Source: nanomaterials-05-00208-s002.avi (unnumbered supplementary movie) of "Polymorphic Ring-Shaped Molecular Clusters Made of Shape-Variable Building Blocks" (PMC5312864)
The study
The authors build DNA origami blocks ("monomers") with two arms joined by a flexible hinge region, designed to open between 60° and 120°. Single-stranded scaffold segments act as springs, and blunt DNA ends on the arm edges can stack onto other blocks. They test how block shape and flexibility affect assembly. There are no cells.

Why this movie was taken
Monovalent salt is known to weaken DNA binding to mica. Probably this is monomer M(11,11) (both springs 11 nucleotides), left on mica for four hours in TAE/Mg2+ buffer with 100 mM NaCl, then imaged in the same buffer; the file has no descriptive caption, so the match is inferred. It is a single-panel atomic force microscopy series, unlabelled; grey level should report height. The paper gives 0.02 frames per second (about 50 s per frame) for excerpts of its movie. No clock or scale bar is seen in the supplied frames. Blue arrowheads and black margins are not explained.

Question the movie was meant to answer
What, if anything, happens over time to the positions, shapes and connections of the blocks on mica in the presence of NaCl?

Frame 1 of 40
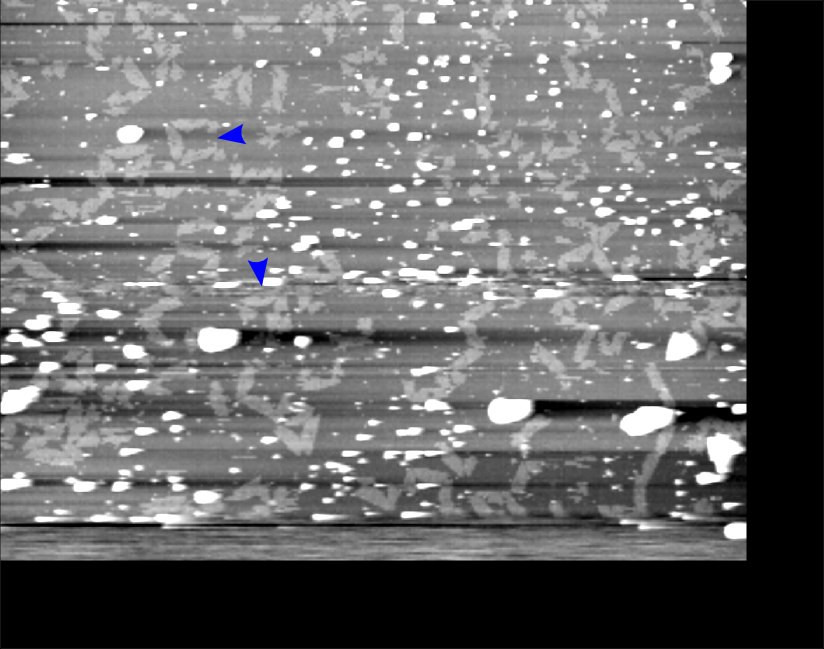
The blocks are DNA origami monomers: a long scaffold strand folded by short staples into two stiff arms that meet at a flexible hinge, with single-stranded scaffold segments acting as springs that bias the opening angle. Blunt helix ends on the arm edges can stack base-to-base on a neighbour, a weak, reversible bond, so the hinge's flexibility should influence which contacts form. DNA and mica are both negatively charged. Mg2+ bridges them, and Na+ is known to compete for those sites, so added NaCl probably leaves the blocks held loosely enough to slide, meet and rearrange. The experiment asks whether they do.

At the start, many blocks already lie flat on the mica as low plateaus of fairly uniform height, which fits single-layer origami. Some are bent or V-shaped, consistent with two hinged arms at varied openings. Others touch in short zigzag chains and irregular clusters, and one long, gently curved strip is probably several blocks joined end to end, though individual seams are not resolved. Bare mica between them leaves room to move. The much taller particles are not single blocks and may be aggregates or residue. One frame cannot distinguish stacked bonds from chance contact, or show mobility.

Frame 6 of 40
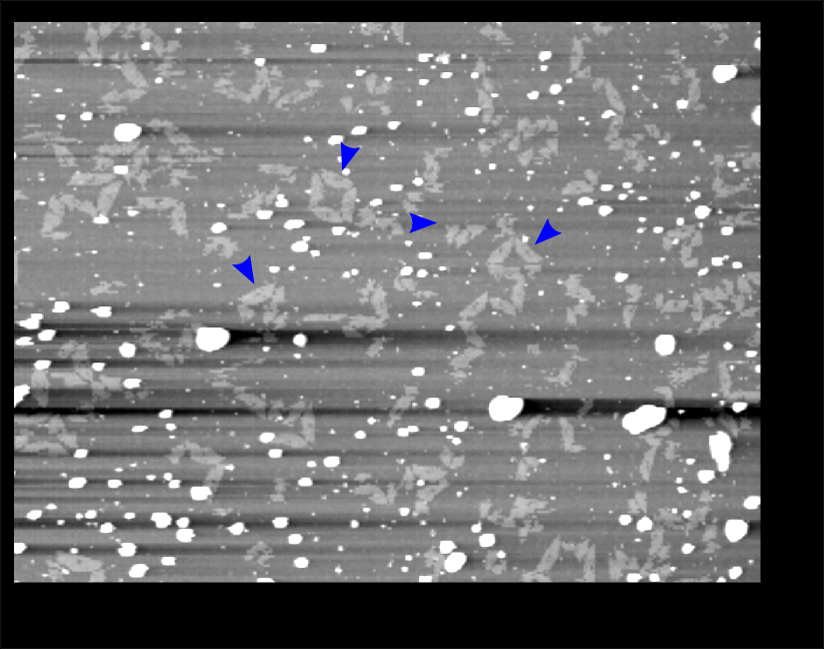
The blocks are mobile: over five scans (about four minutes, if the paper's rate applies) they shift, turn and swap partners while the largest tall particles hold their places, so this is not drift of the whole surface. In other DNA origami on mica, excess Na+ displaces some Mg2+ and raises mobility (PMC9853508). That fits here, though without a salt-free comparison, and with a tip that may push blocks, the cause is inferred.

Contacts both form and fail. The long curved strip shortens, then by the later scans breaks into ragged pieces, supporting the idea that it was several blocks held by weak, reversible bonds. Blocks in the middle of the field join into a four-sided ring by the second scan; it looks open in the third, when all blocks image faintly, and is closed again in the last two. Nearby, a roof-like loop forms at the free end of a zigzag chain that was already there, while a small separate triangle closes for one scan and has broken by the next. Hinge flexibility probably lets the arms adjust their angles until free ends meet and stack. A zigzag near the left edge hardly changes, so some open chains are also held firmly.

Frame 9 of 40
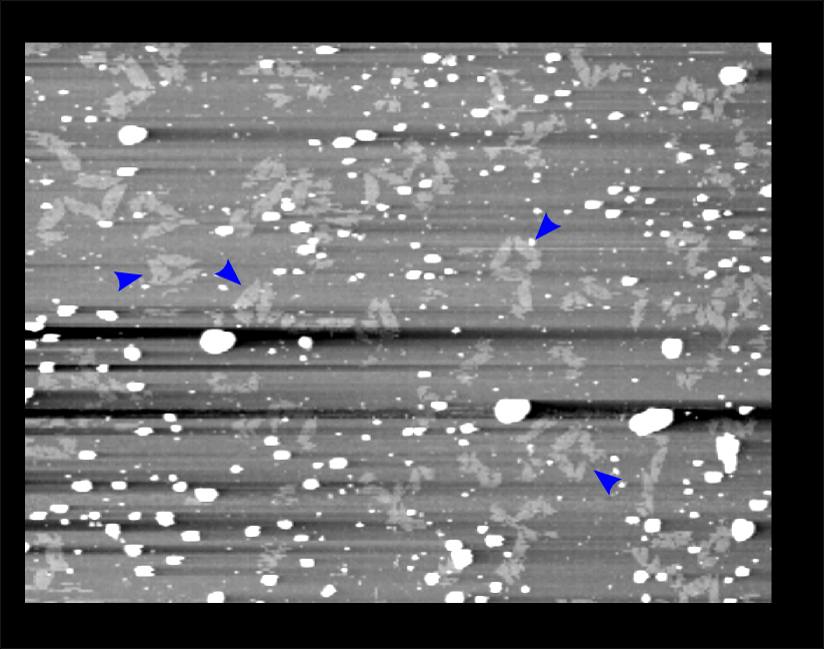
Closing into a ring does not make an assembly permanent. The central ring keeps its open middle for one more scan, is crowded and distorted by neighbours in the next, then smears into a ragged cluster. The loop on the zigzag chain instead stays around bare mica and becomes clearly four-sided, with a short piece on one side. It keeps one block as a tail, but the middle of the zigzag below is lost in the last scan, so the rest of the chain is cut off. A ring has no free end, so one broken contact need not release a block, but hinge strain or weak adhesion could still open it.

Broken contacts can also be remade: the long curved strip, a stub and a fragment in the first scan, is a continuous strip again at the same site in the last two. Blocks also leave their sites. In a sparse area, a hook-shaped assembly collapses within one scan to a stub beside a tall particle, then vanishes while that particle stays put. Its blocks may have desorbed, slid away or been swept off by the tip. Two loosely ring-like groups newly appear by the last scan, so assembly and loss run side by side. Seams are too blurred to confirm stacking.

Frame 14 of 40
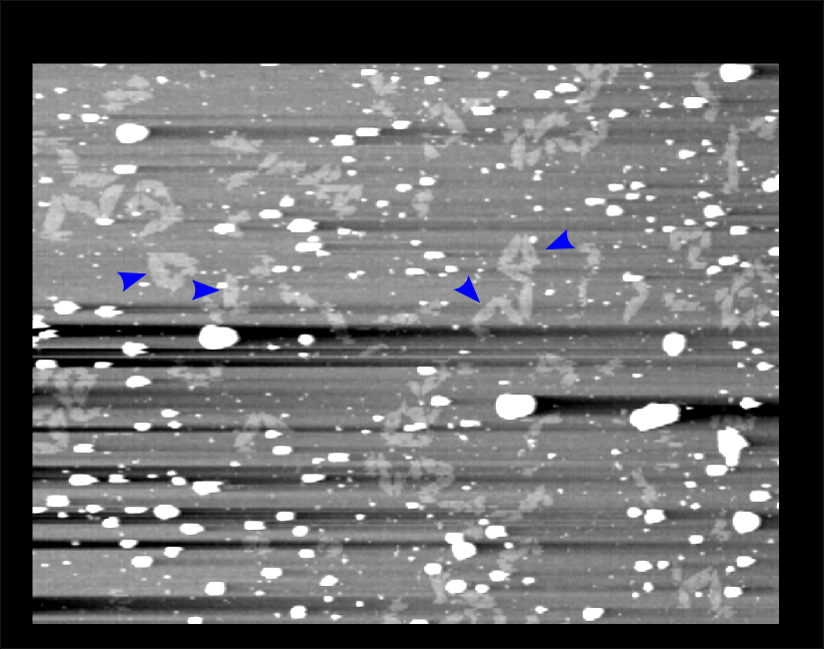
A closed assembly changes its shape without coming apart. The four-sided loop beside the tail tightens within one scan, between the first and second here, into a compact triangle whose bare centre is about a third of its former area, and then keeps that outline. Its short fourth side has probably folded in or left, and the remaining ends stacked, so flexible hinges allow more than one closing angle. The tail block stays, and another arm-like piece sits beside it from the third scan, making a V-shaped branch by the end. This fits a mobile block being captured at an exposed edge, probably by blunt-end stacking, though the seam is unresolved.

The two loosely ring-like groups diverge. One loosens midway, then recovers a clear outline around bare mica, as expected if weak contacts can break and re-form before the blocks disperse. The other persists for two scans, then disperses. Nearby, a ragged cluster shrinks to a short, arm-like stub, and the long strip breaks up again. In the sparse area, a bent assembly is reduced to a fragment before an inverted V appears close by; whether these are the same blocks cannot be told. Anchoring by mica could also explain the triangle's survival.

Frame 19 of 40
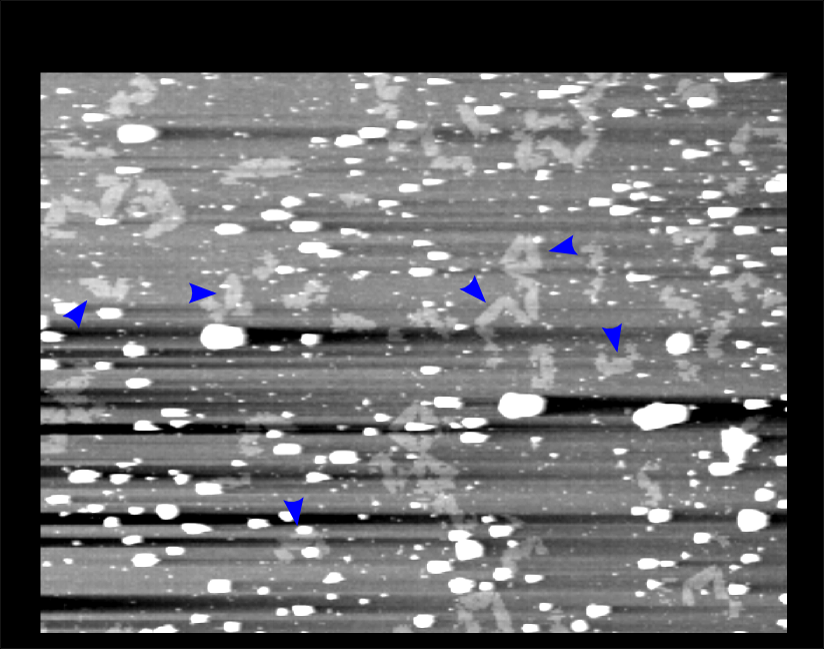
A recovered closed outline still does not guarantee survival. The ring-like group that had regained a clear outline opens on one side within a scan, and a smaller, ragged V-like piece then lies slightly displaced from its site. One lost contact probably turned the ring into an open chain with free ends, which could then shed blocks, though tip force could have done the same.

The triangle-like group, in contrast, remains recognisable through all five scans, and its V-shaped branch stays attached. An open zigzag and a hooked chain near the left edge keep their outlines just as well. An open assembly can therefore last as long as a closed ring, so local grip on mica or the particular stacked contacts may matter as much as closure.

Elsewhere, a small U-shaped piece settles near the tall particles and stays for several scans, and faint, ragged material appears and stays lower in the sparse area, consistent with sliding or re-adsorption. The inverted V there also holds its place; its gap in the last scan lies under a dark scan streak that crosses bare mica too, so it is not a loss of blocks. Blocks are still exchanging, with no clear net drive toward closed shapes.

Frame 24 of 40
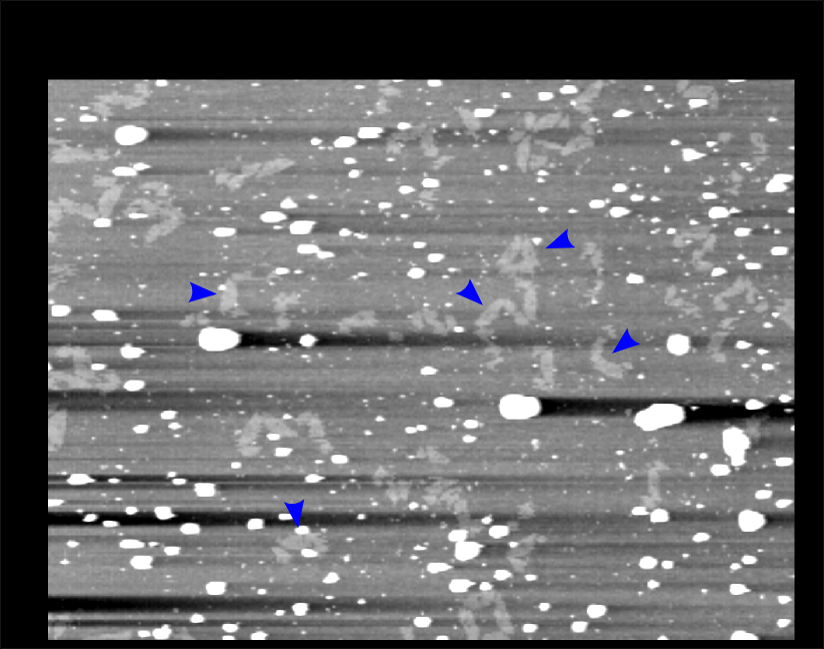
Assembly resumes in the sparse area, apparently by stepwise capture. The inverted V there stays in place throughout. Faint, streaky material collects beside it in the second scan, becomes a bent piece, turns ragged, and by the last scan stands as a second limb whose end almost meets the V, making a broad arch with an open base. Mobile blocks probably reached the V's exposed arm edge and began to stack, with the ragged stage reflecting motion before the contact settled. The tip images more sharply in the later scans, so some gain in clarity is not biological, but the second limb is new.

Loss continues elsewhere: a free-standing inverted V low in the field vanishes within one scan, the marked piece near the left edge lasts several scans and then disappears, and a central cluster loses most of its upper, loop-like part. The small U-shaped piece stays in place but its outline alternates between U and a more open L, consistent with hinge flexing or pivoting. The triangle and its V-shaped branch persist, as do the open zigzag and hooked chain near the left edge, so local stability and turnover still coexist.

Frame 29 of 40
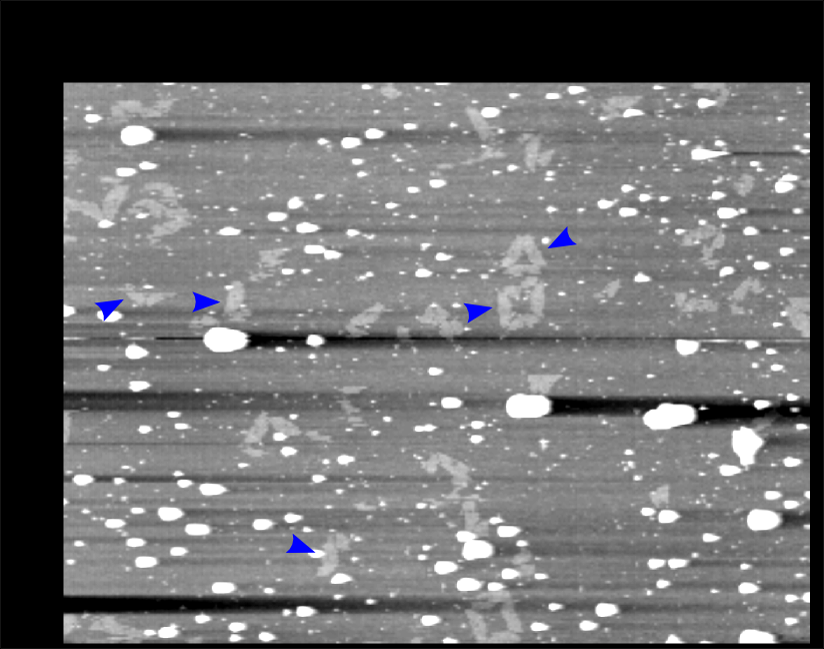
An open branch has now closed. The V-shaped branch below the triangle-like group is unchanged for two scans, bends inward in the third, and by the fourth has become a four-sided ring around bare mica, still closed in the last. Closure therefore takes no more than two scans (under two minutes at the paper's rate). Its free arms probably swung at their hinges, perhaps with a captured block, until blunt ends met and stacked. The triangle stays closed beside it, so two closed assemblies now adjoin, and another four-sided ring stands at the lower edge of the scan.

Open pieces fare unevenly. The broad arch splits within one scan, and its newer limb separates and vanishes two scans later; the older inverted V smears and shifts for one scan, then is back at its site. The second limb was therefore at most weakly attached. The small U-shaped piece disappears, yet the zigzag and hooked chain near the left edge persist. Closure still gives no guarantee: near the left edge a ring appears, sharpens for one scan, then decays to a fragment.

Fewer blocks remain across much of the field, so loss now seems to outpace arrival. Desorption aided by Na+ or sweeping by the tip could both contribute, perhaps sparing the assemblies that grip the mica best.

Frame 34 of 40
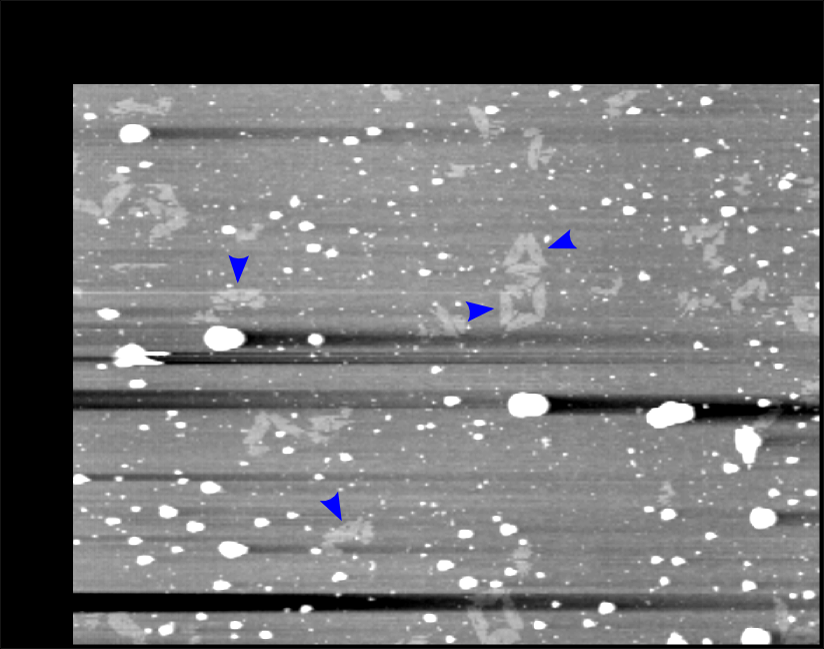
The two adjoining closed assemblies persist through all five scans. The newer four-sided ring keeps its bare centre and looks more diamond-like in the last scan, so its hinges probably flex without the ring opening. That is a longer run than several earlier rings managed, but neighbours or local grip on mica could also explain it.

In the sparse area, the inverted V gains a second limb within one scan. This time the zigzag lasts, though its outline keeps changing, so the same site can recapture blocks and hold them longer. The marked lower piece briefly opens into an inverted U, then contracts into a ragged cluster; the upright arm near the left edge becomes bent, then ragged.

Loss still continues: a bent chain low in the centre vanishes by the second scan, as does the tall particle beside it. A similar particle then appears, streaked, farther left. This strengthens the case that the tip sweeps some material, so NaCl need not account for every loss.

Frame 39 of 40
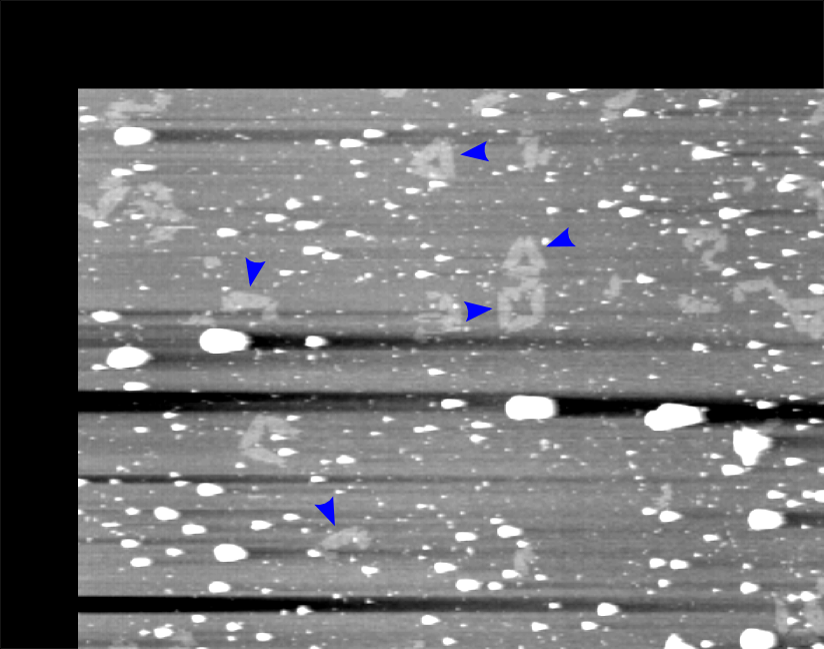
A new closed assembly forms while another is lost. Above the adjoining pair, ragged, shifting material has lain on otherwise bare mica; within one scan a triangle-like ring stands there, and it stays through the last four. Mobile blocks probably slid in or re-adsorbed and stacked until no end was free, but closure was too quick to resolve. In the same scan, the four-sided ring at the lower edge, which had kept its shape for about ten scans, vanishes completely without leaving a fragment. It probably desorbed or was swept off as a unit, so closure does not protect against loss from the mica.

The older triangle and the adjoining four-sided ring persist. So do the open zigzag and the hooked chain near the left edge, so long life here is not confined to closed shapes and points to local grip on mica.

The longer zigzag in the sparse area proves less durable than it looked: its second limb holds for three more scans, then disappears. One scan later the remaining inverted V gains a lower arm, leaving an open, C-like shape, consistent with capture of another block or hinge rearrangement. The ragged marked piece near the left edge becomes a clearer arch. Contacts remain reversible in both open and closed assemblies.

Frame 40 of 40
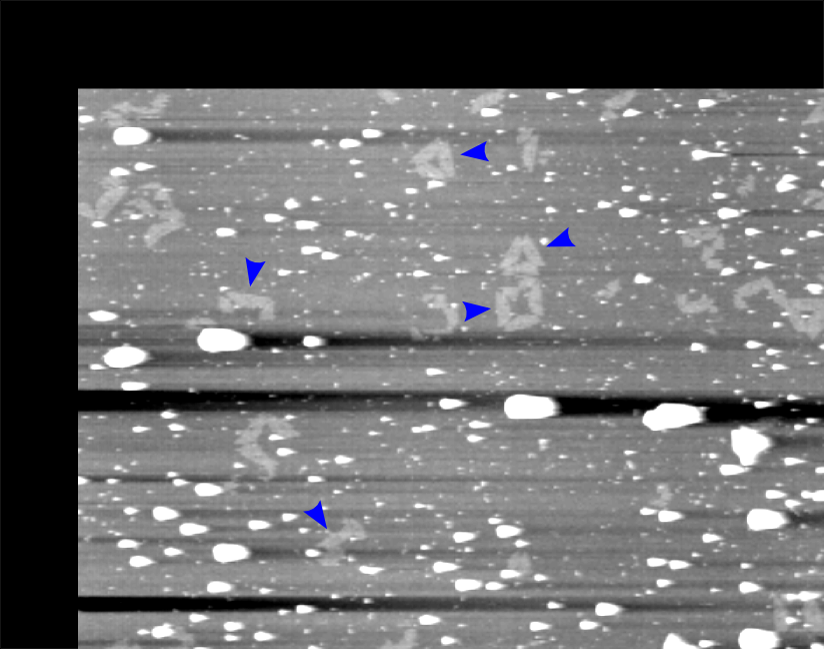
In the last scan, the closed assemblies hold while some open ones still change shape. The older triangle, the adjoining four-sided ring and the newer triangle above keep their sites and bare centres. The marked arch near the left edge also stays, as do the zigzag and hooked chain above it, so open chains can be just as still.

In the sparse area, the C-like chain opens: its lower arm now points more steeply away from the upper bend, giving a longer, question-mark-like outline. That fits an arm swinging at its hinge or at a stacked joint, without loss of the block. The lower marked piece changes from a compact arch to a zigzag with an added lower limb, by unfolding or by capturing a block.

Across the movie, blocks slide, join, separate and sometimes close into rings. Some closed shapes last long, but so do several open chains, and one long-lived ring was lost whole. Closure alone therefore does not decide survival, and the separate roles of NaCl, mica grip and tip force remain unresolved.

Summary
Hinged DNA origami blocks lie on mica, probably bridged to it by Mg2+. Their blunt arm edges can stack weakly and reversibly, and Na+ probably loosens their hold on the surface, as known for other DNA origami (PMC9853508). Times assume about 50 s per scan.

At the start, blocks crowd the mica singly, in zigzags and in clusters. Within about 2 min (frame 3), a four-sided central ring has closed and a loop has formed at the end of a zigzag chain. The central ring is lost by about 7 min (frame 9), while a long strip that had broken up is briefly continuous again. Near 8 min (frame 11), the loop tightens from four sides to a compact triangle, which remains to the end. Other rings and chains form, open and disperse. By about 22 to 23 min (frame 28), a branch beside the triangle closes into a four-sided ring, which persists. At about 29 min (frame 36), a second triangle appears above them and stays, while a four-sided ring at the lower edge vanishes whole. Many blocks have left by about 33 min (frame 40), but an open zigzag near the left edge has kept its shape almost throughout.

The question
The movie answers it partly. It clearly shows that blocks change position, shape and connections while the largest tall particles mostly hold their places. Frames 1 to 9 show exchange, loss and re-joining; frames 10 to 11 show a loop tighten; frames 26 to 28 show an open branch become a four-sided ring; frames 35 to 36 show one ring appear and another disappear. Closure does not predict survival well: several rings failed, one after at least ten scans, and open assemblies (a zigzag, a hooked chain, an inverted V) lasted from about 27 to nearly 40 scans.

The movie does not show that NaCl causes the mobility, because there is no salt-free comparison and the tip may move material. Stacking is inferred from shape, since seams are unresolved.

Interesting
1. Closed shapes differ and can interconvert: triangle-like and four-sided rings sit side by side (frame 40), and the older triangle was itself four-sided until frame 11, when its bare centre shrank to about a third. The hinge may accept several closing angles, with a side folded in or lost. Sure of the shapes, unsure of block number. Test: count blocks at higher resolution and compare spring lengths.

2. Coverage falls between the early and last scans, but the survivors are a mix of rings and open chains. Several, including the triangle, the zigzag and the inverted V, lie close to tall particles, so pinning or better local grip may select them. Fairly sure of the loss, unsure of its cause. Test: measure lifetimes by shape and by distance to particles at several scan forces and NaCl levels, and image a neighbouring area only at the end.

3. One sparse site holds an inverted V from frame 14 to the end, apart from one smeared scan (frame 28), while extra limbs join and leave it (frames 24 to 40), giving arch, zigzag and C-like forms. The V may act as a seed that recaptures mobile blocks. This is a guess. Test: map arrivals over many sites and block the blunt ends with thymine overhangs; recapture should fall if stacking drives it.

